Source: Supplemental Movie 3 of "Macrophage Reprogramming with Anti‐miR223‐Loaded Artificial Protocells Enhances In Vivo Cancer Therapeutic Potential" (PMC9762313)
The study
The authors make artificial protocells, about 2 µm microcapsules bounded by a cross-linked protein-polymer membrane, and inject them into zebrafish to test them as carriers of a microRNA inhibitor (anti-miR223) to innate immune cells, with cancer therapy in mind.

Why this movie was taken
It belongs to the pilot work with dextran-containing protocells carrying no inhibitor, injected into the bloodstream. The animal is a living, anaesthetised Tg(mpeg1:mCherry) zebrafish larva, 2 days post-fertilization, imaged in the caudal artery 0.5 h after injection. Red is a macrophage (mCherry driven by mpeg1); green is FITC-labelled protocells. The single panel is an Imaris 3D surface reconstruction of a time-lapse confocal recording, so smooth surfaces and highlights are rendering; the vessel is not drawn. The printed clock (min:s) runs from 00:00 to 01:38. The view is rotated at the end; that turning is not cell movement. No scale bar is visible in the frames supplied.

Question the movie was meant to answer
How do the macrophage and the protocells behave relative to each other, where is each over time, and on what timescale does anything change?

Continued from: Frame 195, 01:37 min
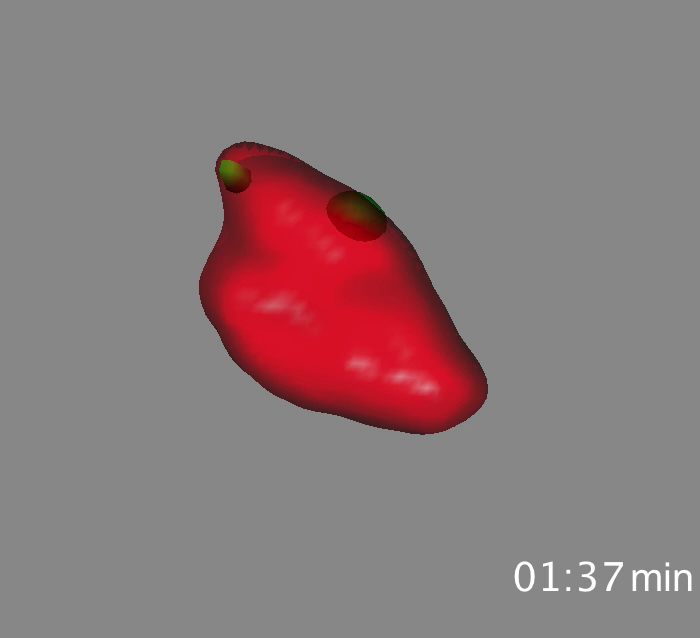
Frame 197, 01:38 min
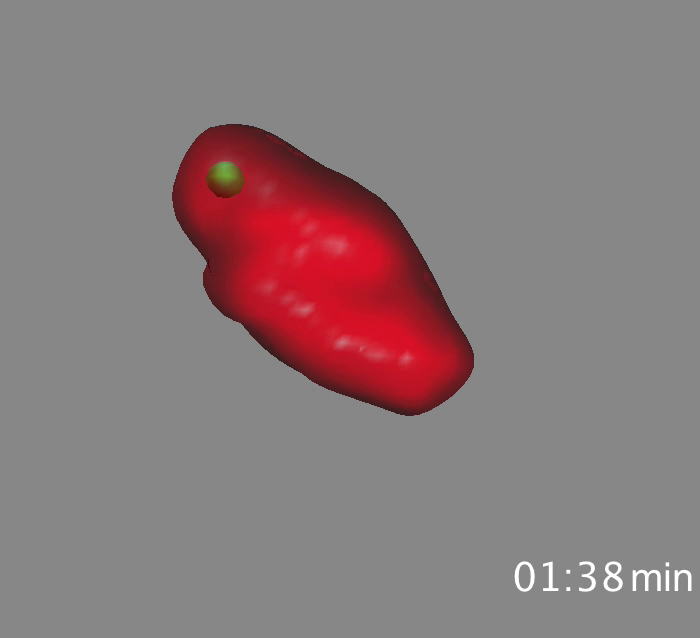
The macrophage has moved forward over the protocell at its broad end, as expected if membrane is surrounding it. In this eighth volume, 14 seconds after the last, that end has swelled into a rounded lobe reaching about 1.1 µm farther, while the capsule has shifted only about 0.4 µm. It now lies wholly within the outline, about 1.8 µm from its nearest edge, where before it sat at the margin. The tapered end has moved the same way by about 1.1 µm and the cell is no longer than before, so the whole macrophage crept forward around a nearly fixed capsule, with its rear following its front. That fits front protrusion coupled to rear contraction better than inward pulling of the capsule.

From near-contact at 56 seconds to this takes about 42 seconds, plausible for engulfment if it is the same capsule; cup formation around larger, antibody-coated red cells takes 2–3 minutes [PMC7948798]. The body is brighter than before but still tinted by the macrophage's rendered surface, as no capsule outside the cell is, so membrane probably lies over it. A flank notch has returned. The shoulder capsule is gone, so it was probably passing. The view has not yet begun to turn, so these changes are not perspective.

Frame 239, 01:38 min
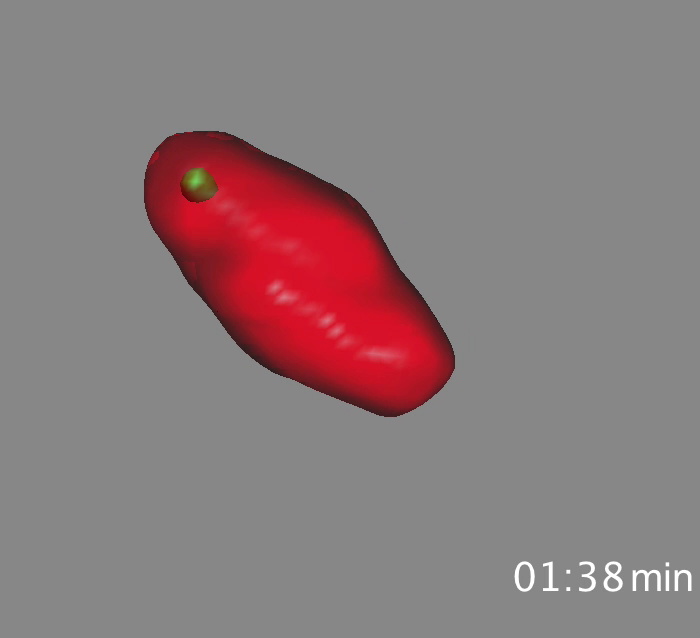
The macrophage and its protocell are not doing anything new here: the clock stays at 01:38 while the view turns, so this is the eighth volume seen from another angle. The turn helps with depth. The FITC-labelled capsule stays well inside the outline of the broad-end lobe and keeps nearly the same distance from its margins. A capsule lying well in front of or behind the lobe should have shifted against them, so engulfment, or a deep cup, is now somewhat better supported. The angle is still modest, and a capsule nestled against the surface is not excluded. It remains bright, with its side toward the cell body darker, so the view does not show that membrane has closed around it.

The flank notch disappears on turning, so it is probably a surface fold whose visibility depends on the angle.

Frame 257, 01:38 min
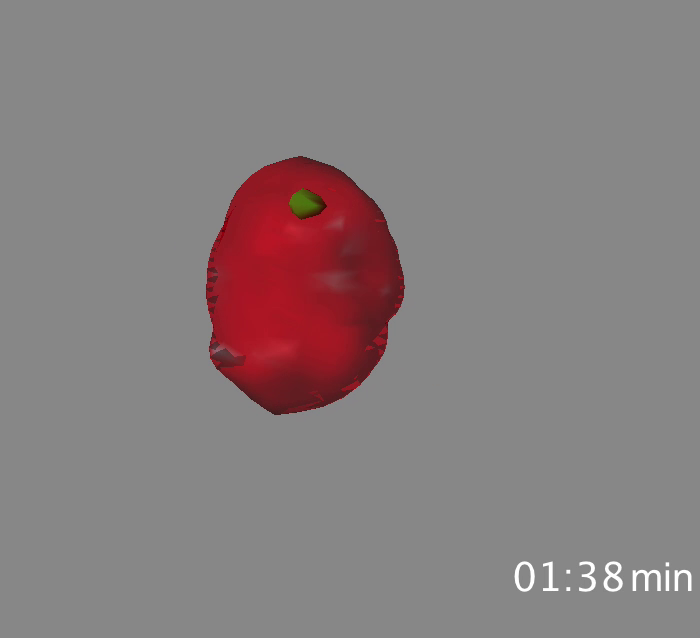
The macrophage is still held at 01:38 while the view turns much further, and its protocell now looks more likely to be inside the cell. The FITC-labelled body travels with the broad-end lobe and stays near its apex, well within the outline at every angle, even as the cell's long axis foreshortens strongly. A capsule stuck to the near or far face should have slid toward an edge and probably stood out in profile; this one did neither. A phagosome just behind the leading membrane fits best, though a deep, still-open cup is not excluded. The capsule's greener shade is no guide to depth, because the translucent surfaces are drawn inconsistently as they turn.

From this side the cell is broad, so there is room for an enclosed capsule, although confocal blur can stretch depth. The capsule's faceted, undersized outline probably reflects coarse sampling, not digestion. A flank hollow comes and goes with the angle, so earlier notches need not mean contraction.

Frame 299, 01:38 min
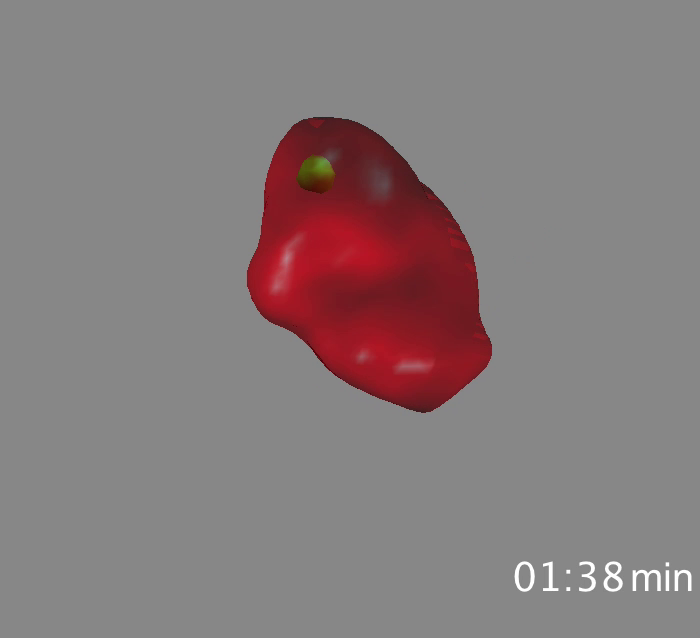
The macrophage most likely holds the protocell inside its broad-end lobe. The clock is still at 01:38, so this remains the eighth volume, but the view has now passed through the opposite face of the cell and come most of the way round. The FITC-labelled body stays within the outline throughout, with at least about 1 µm of cell between it and the edge at every angle, and never projects in profile. The macrophage's rendered surface also tints it from all sides. A capsule resting on the near or far face should have slid to the edge or stood clear of that tint, so this alternative is now unlikely. An early phagosome fits best, formed as membrane moved around the capsule. Axial blur and surface smoothing could still bridge a narrow opening, so a sealed phagosome is not proven.

No second body is drawn from any side, but that says little about the cell's real load: in the paper's Movie 5, apparently this same encounter, FITC spots remain at the flank and a cluster remains at the tapered end. If the tip capsule is the same one throughout, it went from near-contact at 56 seconds to apparent enclosure by 98 seconds, about 42 seconds. Nothing here reports acidification, digestion or cargo release.

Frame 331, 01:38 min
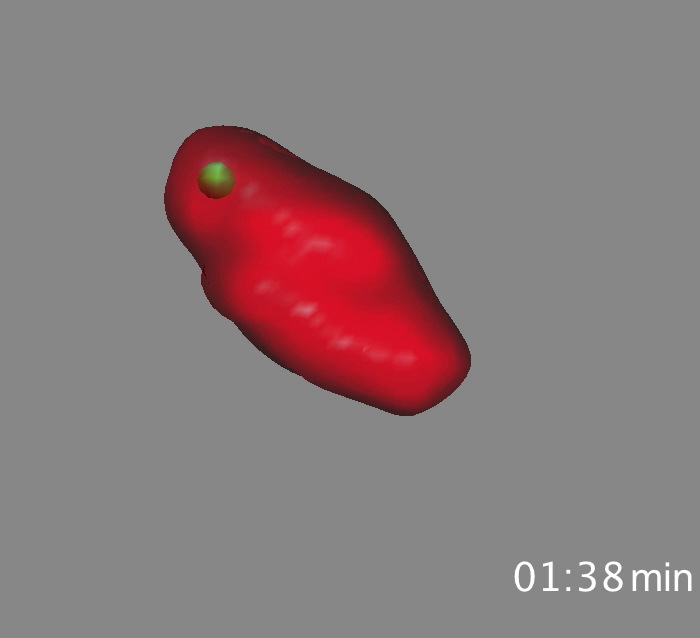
The macrophage ends the recording with one FITC-labelled body apparently enclosed in its broad-end lobe. As the full turn finishes at 01:38, still within the eighth volume, that body stays inside the outline with roughly its own width of cell between it and the nearest margins. An early phagosome remains the best reading, although membrane sealing cannot be shown. The flank bulge flattens only with the angle, so the cell is not reshaping.

The enclosed body is about three-quarters as wide as the free capsule was, so it may be a partly detected capsule, a slightly compressed one, or another one. Its identity with the capsule the tip reached is nevertheless supported by place: the target stayed nearly fixed while the front advanced about 3.6 µm and the rear followed by about 2 µm, so the cell lengthened and crept over the spot. In the paper's Movie 5, apparently the same event, the spot that was fixed outside then lies within the macrophage and moves with it in the volumes after this one, as a retained capsule should. Uptake within tens of seconds is therefore well supported; delivery of cargo remains untested.

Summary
Blood-exposed macrophages are known to clear particles by receptor binding, actin-driven membrane wrapping and phagosome closure. Here, surface changes imply eight volumes, 14 s apart on the printed clock. At 00:00 the macrophage was compact, about 12 µm long if capsules are 2 µm, with three protocells outside it. The one off its broad end stayed within a few tenths of a micrometre through 00:56, probably stuck to the vessel wall, while others appeared and vanished, probably in blood. The cell approached it step by step: the gap was about 1.9, 1.3, 0.9, 0.9 and under 0.1 µm in the first five volumes. At 01:10 the two overlapped, by 01:24 a FITC-labelled body lay within the tip's outline, and by 01:38 the whole cell had crept about 1.1 µm farther, over a nearly fixed capsule. A full rotation kept that body inside, at least about 1 µm from the edge, from every angle. The macrophage therefore probably reached a held capsule by extending and creeping forward, and surrounded it. Sealing of the phagosome and cargo release were not shown.

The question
The movie answers this largely. The front advances about 3.6 µm and the rear follows by about 2 µm, while the target hardly moves. The gap narrows from 00:00, reaches zero in projection by 00:56, is bridged at 01:10, and is replaced by overlap from 01:24. The rotation at 01:38 is the strongest evidence for internal position. Near-contact to apparent enclosure took about 42 s, known only to within the sampling. The paper's Movie 5 appears to include the same encounter as plain fluorescence: cell shapes and passing capsules match volume by volume. There the target spot is fixed, then lies inside the macrophage and travels with it for at least seven more volumes, which supports retention. Its clock gives 9 s per volume, not 14, so the 42 s could be nearer 27 s. An open cup at 01:38 is not excluded.

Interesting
1. The target stayed put while other capsules came and went. Wall adhesion may make particles easier to capture. The stillness is clear through 00:56; its cause is a guess. In Movie 5 the front seems to touch the same spot once earlier and draw back, so a first touch may not commit the cell. Image an endothelial reporter and flow at high speed, and compare uptake of stuck and drifting capsules.

2. The reconstruction shows fewer capsules than the cell carries. In Movie 5 a FITC cluster sits at the tapered end and spots persist at the flank, so the flank body drawn at 00:28, 00:42 and 01:10 was probably attached throughout and missed in between, whereas the shoulder bodies appear as streaks and were probably passing. Earlier load may change how readily the cell takes the next capsule. The match is fairly sure, the effect unknown. Count capsules per macrophage in raw stacks and track new uptake against load.

3. The enclosed body at 01:38 is about three-quarters as wide as the free capsule. This could mean compression, a smaller capsule, early FITC dimming by acid or incomplete detection, which I favour. The size difference is fairly clear, its meaning is not. Co-label capsules with a pH-insensitive dye, add membrane and lysosome markers, and measure the raw stacks.

